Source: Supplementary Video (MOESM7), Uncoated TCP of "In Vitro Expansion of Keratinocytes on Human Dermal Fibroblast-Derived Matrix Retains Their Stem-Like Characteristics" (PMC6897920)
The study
The authors grow primary human neonatal keratinocytes (passage 4 or 5) in a defined serum-free, feeder-free medium on three substrates: a cell-free matrix laid down by human dermal fibroblasts, a collagen I coating, or no coating. They compare adhesion, proliferation, cell size, differentiation markers and movement.

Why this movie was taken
It is one of six live-imaging videos (each substrate condition on tissue culture plastic or on etched glass coverslips). This one shows keratinocytes on uncoated tissue culture plastic (TCP), the condition without matrix protein. Cells were seeded and left overnight to adhere before filming. Single panel, greyscale transmitted light (looks like phase contrast), no fluorescent marker. 10x objective, one image every 15 min; the printed clock runs from 00:00 to 44:00 (hours:minutes). No scale bar is visible.

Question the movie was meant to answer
How do keratinocytes on uncoated plastic move, associate with one another and change in shape or size over about two days?

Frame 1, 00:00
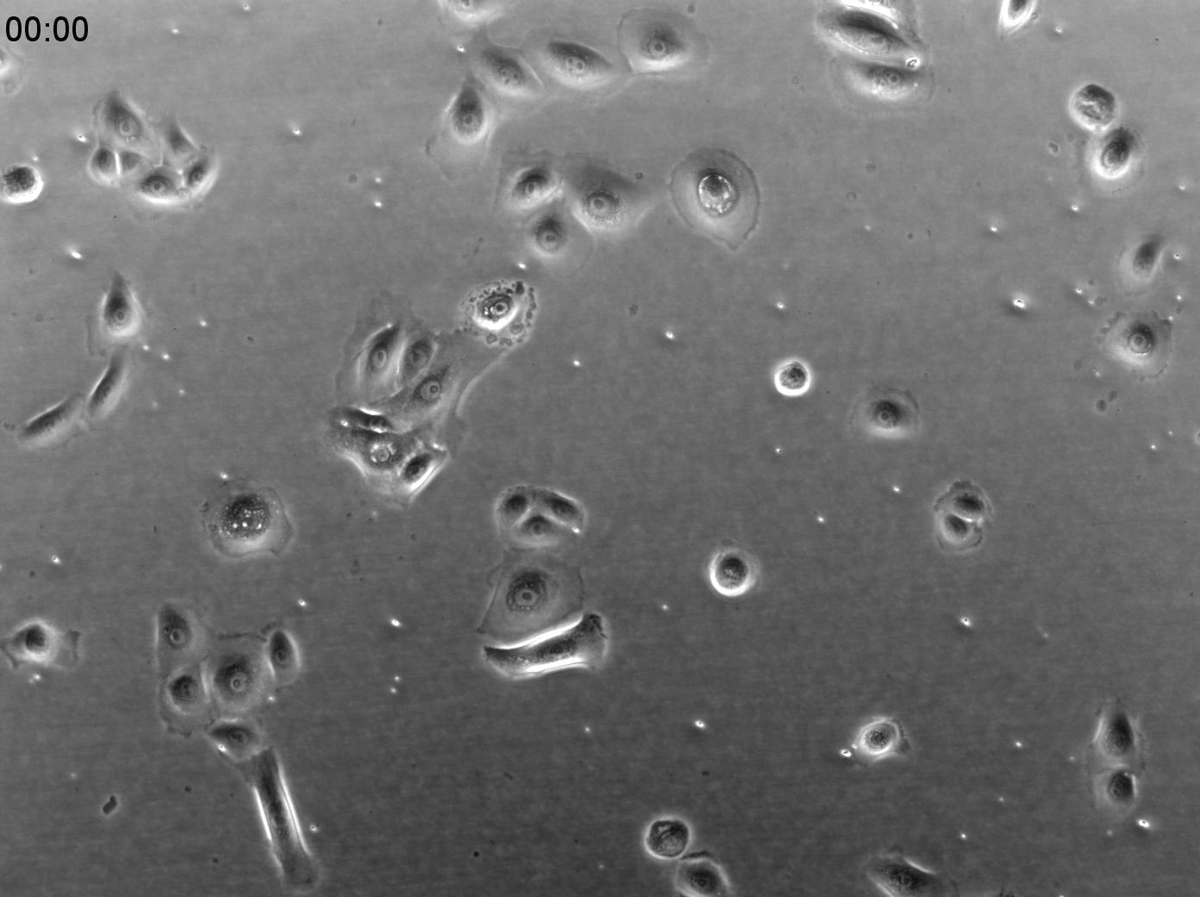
Neonatal keratinocytes, the cells that renew the epidermis, have settled on plastic and must now build their own footing. In skin, basal keratinocytes grip laminin-332 in the basement membrane through integrins α3β1 and α6β4, push out actin-driven lamellipodia to move, and join neighbours through cadherin junctions. Losing matrix contact favours differentiation, when cells typically enlarge and stop dividing. Here nobody supplied matrix, and the serum-free medium probably brings little adhesive protein, so the cells likely rely on laminin and fibronectin they secrete themselves. The movie tests how well they then spread, migrate, associate and keep their size.

After a night of adhesion, the population is sparse and uneven. Some cells remain round and phase-bright, so they are poorly spread, or possibly dividing or dying; one frame cannot tell. Others have flattened, with thin lamellae around a nucleus with visible nucleoli. Many sit in pairs or small groups, which could be daughters of recent divisions or cells that met; the compact trio looks like a young colony. Among them lie much larger, flatter cells, some with granular or vacuole-like material around the nucleus, perhaps already differentiating or stressed. A few elongated cells with bright, thick edges appear stretched under tension, held mainly at their ends.

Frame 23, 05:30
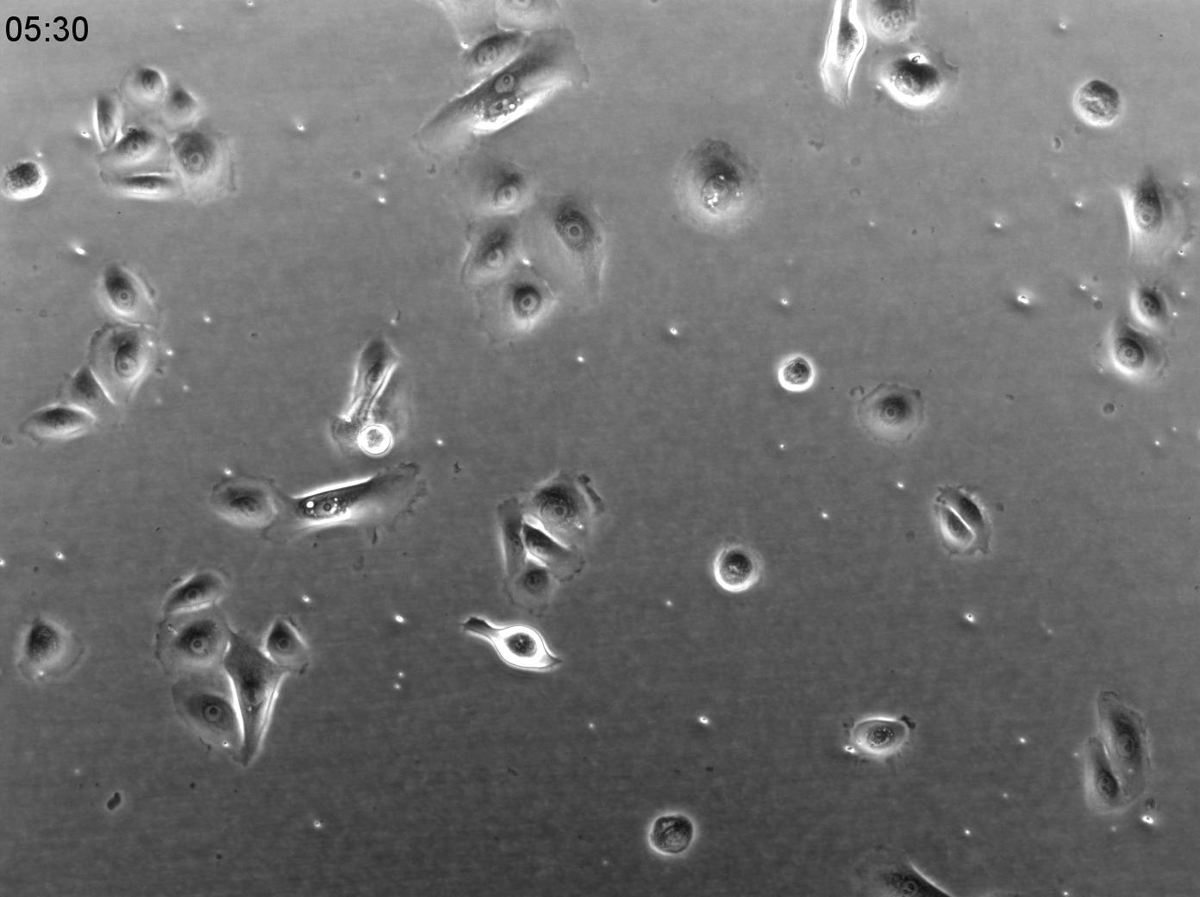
Cells that can grip now crawl actively, so bare plastic has not stopped migration; laminin-332 they deposit themselves probably supplies much of the traction. The large central group disperses within about three hours, most of its cells moving into the neighbouring group and leaving a vacuolated cell behind. Contacts are therefore easily remade, as expected of loose cadherin junctions in motile keratinocytes. The large cell below the trio joins it, and an isolated pair rotates in place, its pull turning inward rather than carrying it away.

Two stretched cells shorten: one collapses into a compact, phase-bright body between 01:45 and 02:45, probably as actomyosin tension broke its end attachments, while the other draws its tail toward its colony. The granular, flat cell extends a broad lamella and travels, so granules do not mark immobility. Several round cells stay put for 5.5 hours, too long for normal mitosis, suggesting failed spreading or poor viability. The new bright sphere beside the former central group could be dividing or dying.

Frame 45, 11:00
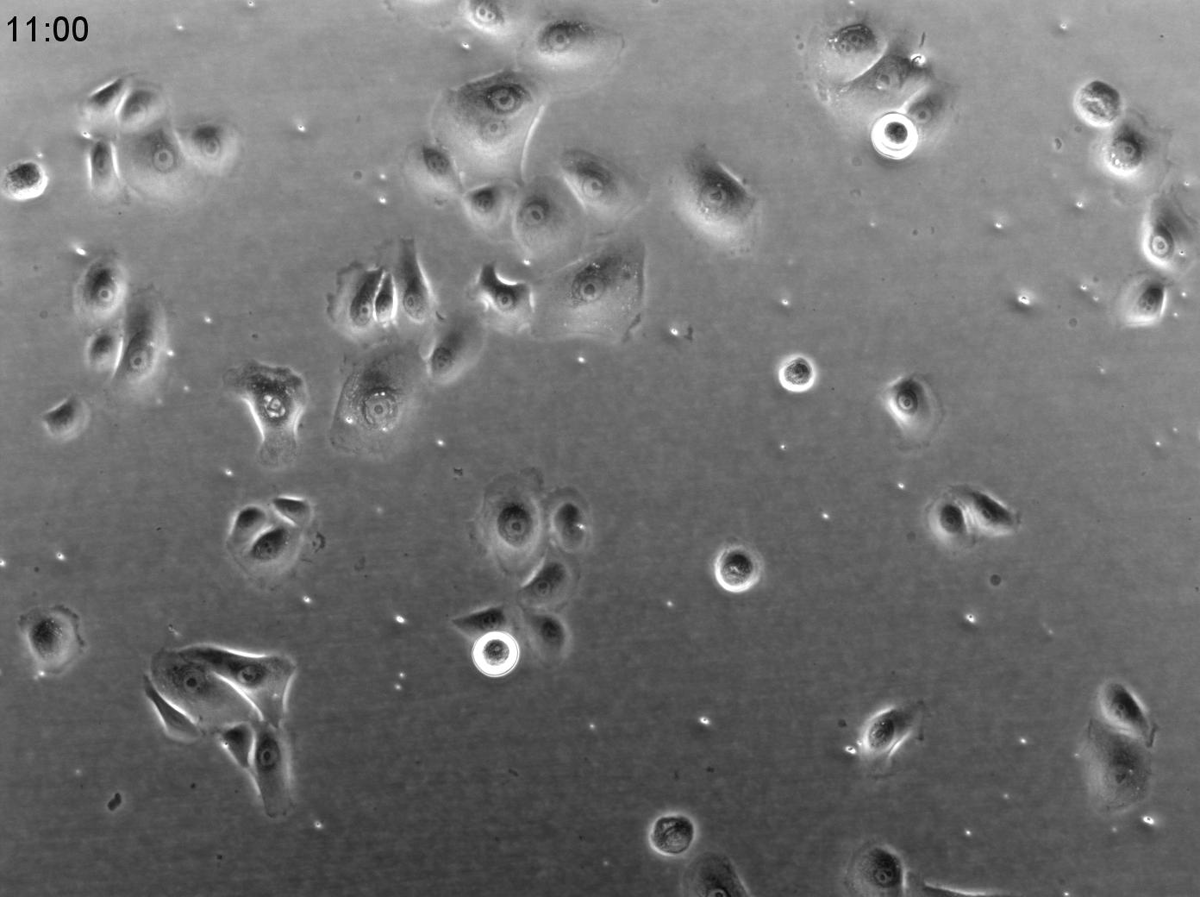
The keratinocytes are dividing as well as migrating, so bare plastic has not forced them out of the cycle. A cell at the left edge rounds at 05:45 and is a doublet by 06:15. Others follow beside the stretched lower cell (07:15), at the left of the upper cluster (08:45), and in three left-hand groups between 09:45 and 10:00. These cells round for about half an hour, and the daughters flatten and crawl within another half hour, rebuilding focal adhesions. The sphere left beside the former central group is also replaced by two small cells by 07:00, which favours mitosis over the death I left open.

Two stretched cells behave differently: they retract their ends and become spheres, the lower, central one by about 09:00 and the upper one by 10:00, after briefly rounding at 08:00 and putting out two tails again. Both are still round, so this could be slow mitosis or adhesion failing under actomyosin tension.

Of the two vacuolated cells, the travelling one spreads from a taut strip into a broad lamella, so its stretched state was reversible; enlargement alone does not show differentiation. The isolated pair stays together, while several round cells, immobile for 11 hours, look increasingly nonviable.

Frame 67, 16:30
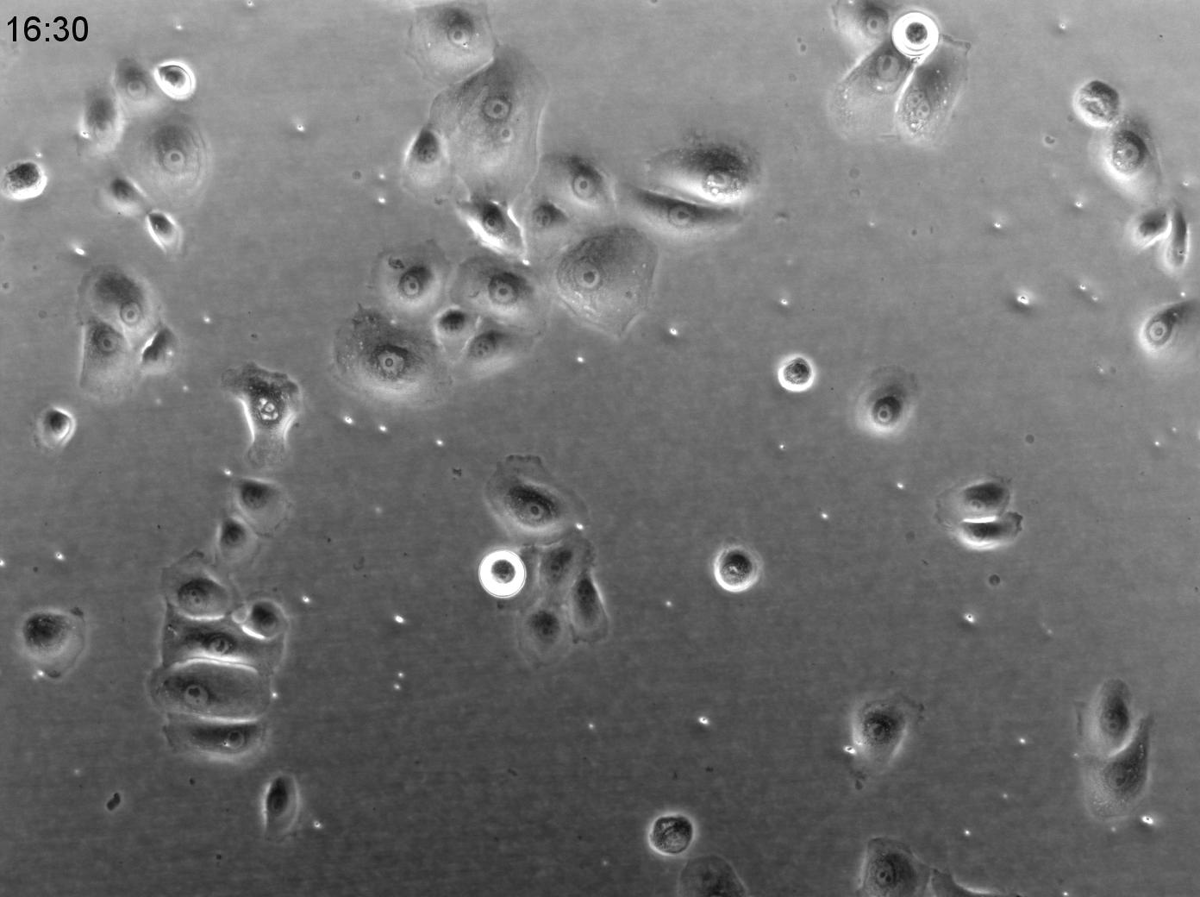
The keratinocytes on bare plastic keep dividing and regrouping, but their grip is uneven. The clearest division is at the right edge, where a flattened cell becomes a bright doublet by 12:00 and two small, spread cells by 12:45. A rounded cell in the upper-left colony at 15:30 is probably another, since two small cells lie there at 16:30, and a neighbour has now rounded.

The two spheres remain round nearly seven hours after rounding, so normal mitosis is unlikely; arrest, death or failed adhesion fits better. They shift alongside their neighbours, which probably tow them through residual contacts.

One cell leaves the trio below the vacuolated cell and joins the lower colony, while the other two separate, reunite and move toward it. By 16:30 that colony has reorganised into parallel, flattened cells, suggesting that junctions now share tension, though bright gaps show incomplete sealing. Contact probably steers cells, but individuals still leave, so cohesion remains provisional. The vacuolated cell hardly moves.

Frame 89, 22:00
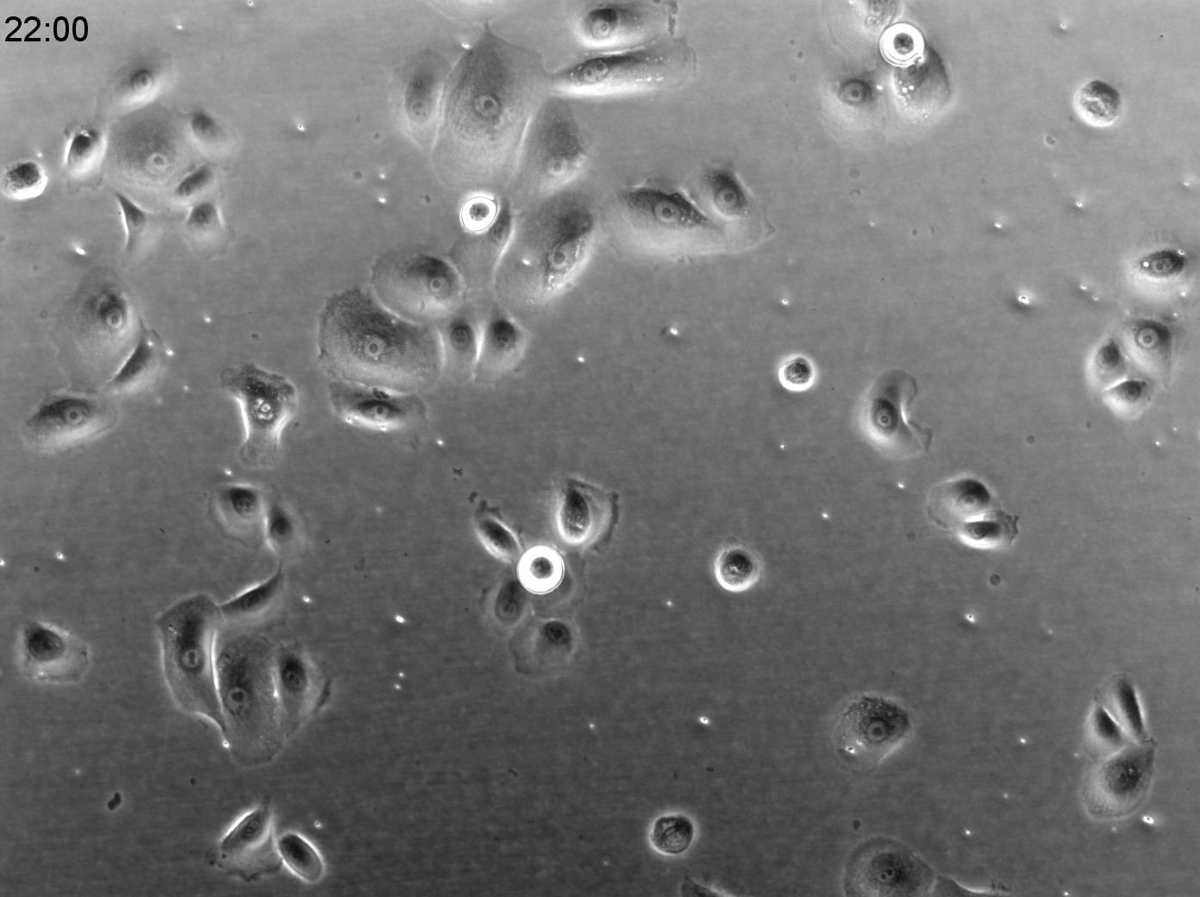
The keratinocytes keep crawling and dividing on bare plastic, but their colonies do not hold together. The parallel lower-left colony loosens by 18:15, strings out into a chain and by 22:00 has split, with two cells now separate below it. This weakens my suggestion that its junctions shared tension; cadherin contacts probably form but have not matured enough to resist each cell's traction.

Two divisions are clear. The upper-left neighbour that had just rounded splits by 17:00 into two small cells. At lower right, the upper cell of a pair rounds by 17:30, is a doublet at 18:00 and yields two small daughters that stay beside their large neighbour. In the upper-left colony, small cells now ring the large, flat cell, suggesting that size differences persist within colonies.

The two long-lived spheres have stayed round for about 12 to 13 hours, strengthening arrest or death over normal mitosis. Below the large upper cell, another cell rounds, partly re-elongates and rounds again, probably through fluctuating contractility or adhesion, though its latest rounding could be mitosis.

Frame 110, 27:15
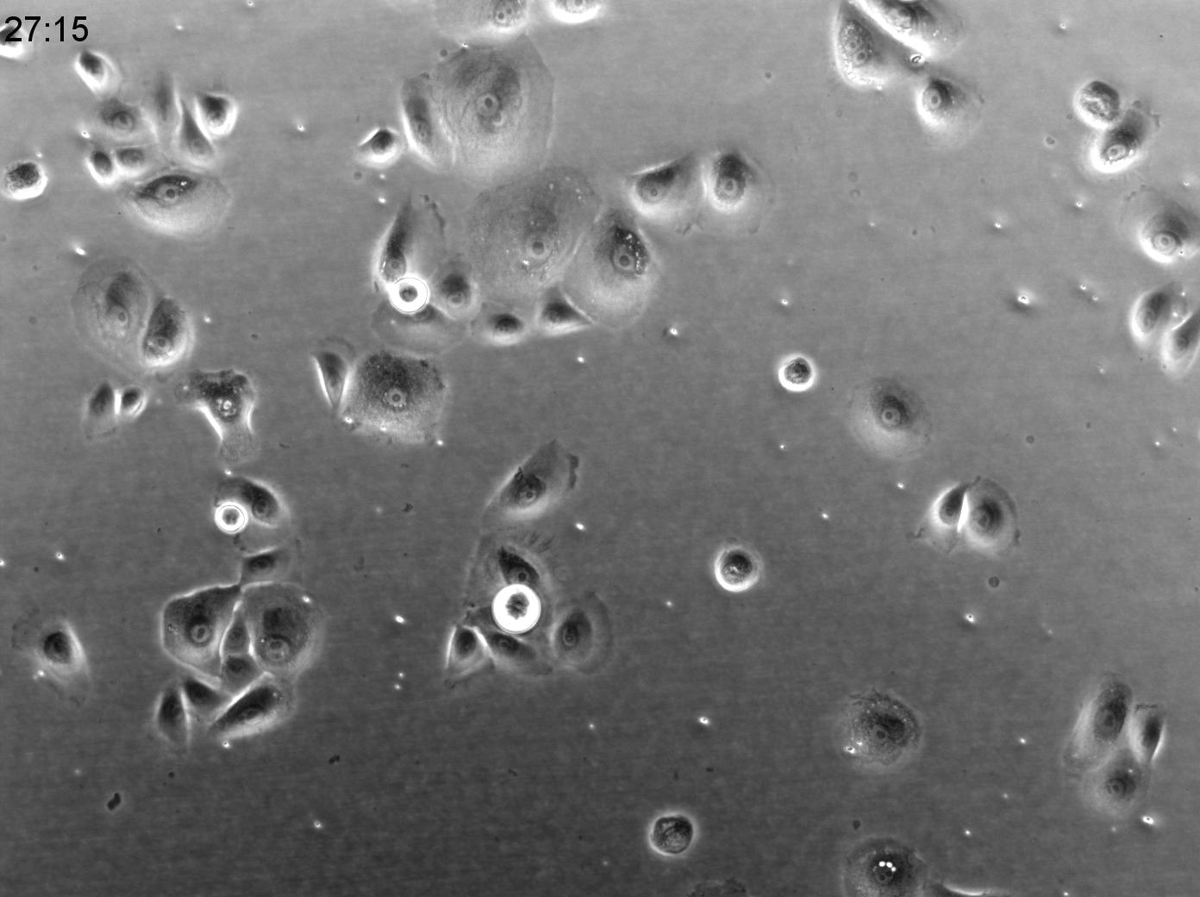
The keratinocytes are dividing more often than in the previous 11 hours, and daughters resume spreading within an hour or two, so plastic still supports cycling after a day. Of the two cells that had left the lower-left colony, one rounds by 22:15 and is two small cells by 22:30. Below the upper cluster a cell rounds, is a doublet by 24:30 and gives two small cells that line a large flat neighbour. Similar divisions occur in the upper-left colony (doublet at 23:45), below the stationary vacuolated cell (two small cells by 24:00), inside the lower-left colony (doublet at 25:45) and at the left edge (26:00).

Dispersal is also reversible: the strays and their new daughters reach the lower-left colony by about 24:00, and it tightens around them. Meanwhile a cell leaves the large central-left cell and joins the group around the persistent sphere. The large cell then becomes disc-like, so neighbours had probably constrained its shape.

That central sphere has stayed round for about 18 hours, and the top-right one is carried out of view over the upper margin by its neighbours at about 27:15. The sphere that rounded twice also stays round for this whole interval while moving with its neighbours, so I now doubt its latest rounding was normal mitosis.

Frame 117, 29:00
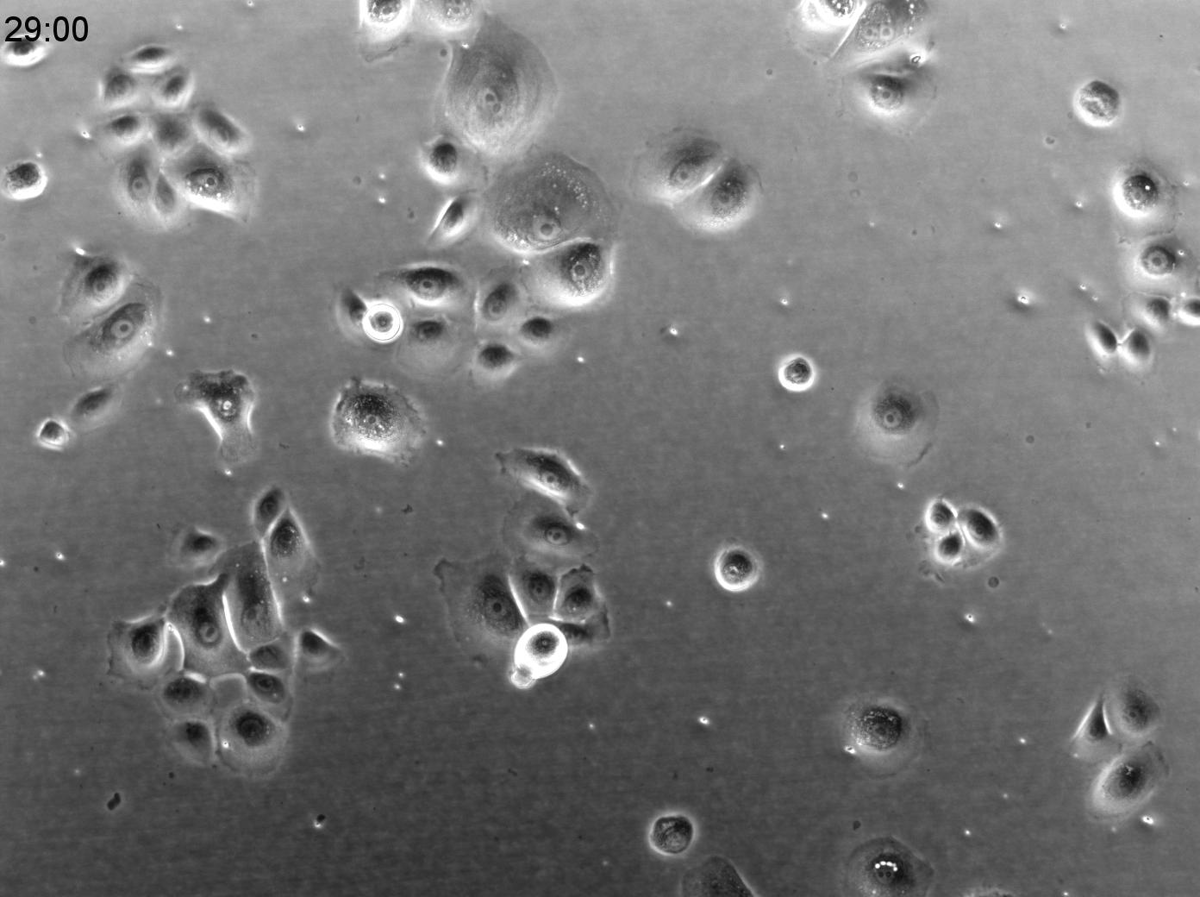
The keratinocytes are in a burst of division, six in under two hours, and the lower-left colony now grows by both proliferation and recruitment. The bright sphere above this colony splits by 27:45 into two small cells, which flatten beside it; a bottom cell rounds at 27:45, is a doublet at 28:15 and becomes small, spread cells by 28:30. The upper-left colony and the pair at right-centre each divide too. At the right edge two neighbours divide in turn: one rounds at 27:45 and splits by 28:15, and the next rounds at 28:30 and is a doublet by 29:00, probably still joined by a midbody bridge. These cells round for about an hour or less, as expected of mitosis.

An isolated cell left of the lower colony rounds briefly, then crawls in by 28:45 as one cell, so rounding alone does not indicate division. Another small cell leaves the large, granular central-left cell, which then contracts, and reaches the upper cluster.

The central sphere, round for about 20 hours, turns oval and bulges at its edge. This could be blebbing before death or late, abnormal mitotic exit.

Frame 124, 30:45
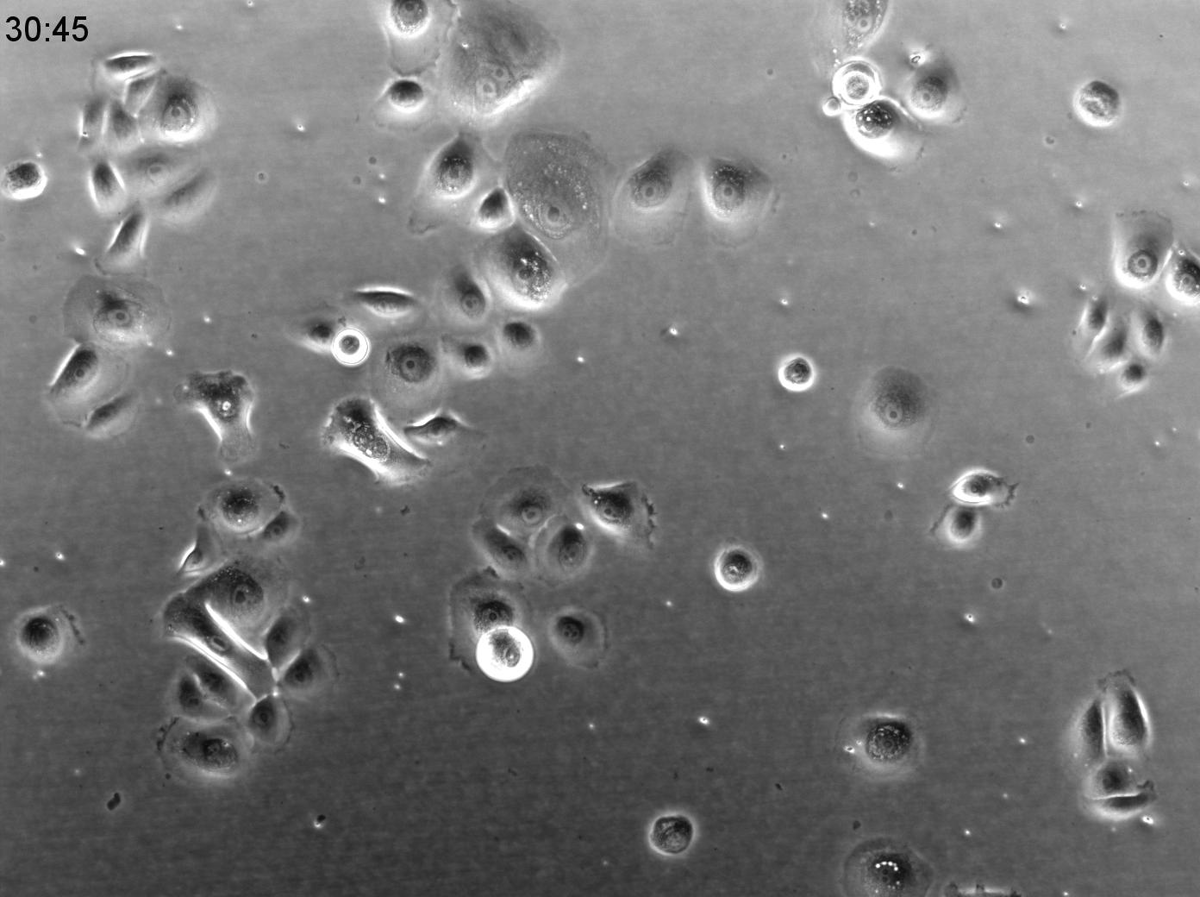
The keratinocytes now mainly redistribute, with no clear new doublet, so the division burst has probably eased. The left-edge cell of the lower-left colony stretches away by 29:15 and is isolated by 29:30. The right-centre trio loses a member by then, as a small, bright, rounded cell appears below it; that is probably the same cell, weakly attached. Another cell, possibly this one, comes up from the lower field margin and joins the lower-right group. Contacts therefore still yield easily to traction. At the right edge, the doublet's daughters separate and spread, supporting completed mitosis.

The granular central-left cell turns from a disc into a stretched, polarised cell by 30:00, so its contraction was reversible and it can still rebuild its front.

The central sphere loses its bulge by 29:15, pushes out another at 29:45 and loses that by 30:00. It stays round and intact, now for nearly 22 hours, so the bulging led to neither lysis nor division; transient blebbing is likely. It is also about a fifth wider than when it first rounded, which suggests swelling and fits a failing cell better than a mitotic one. At top right a round cell, riding on a bright granular neighbour, comes in over the upper margin from about 29:15 already rounded. It may be the sphere that left there two hours earlier, so its age is unknown.

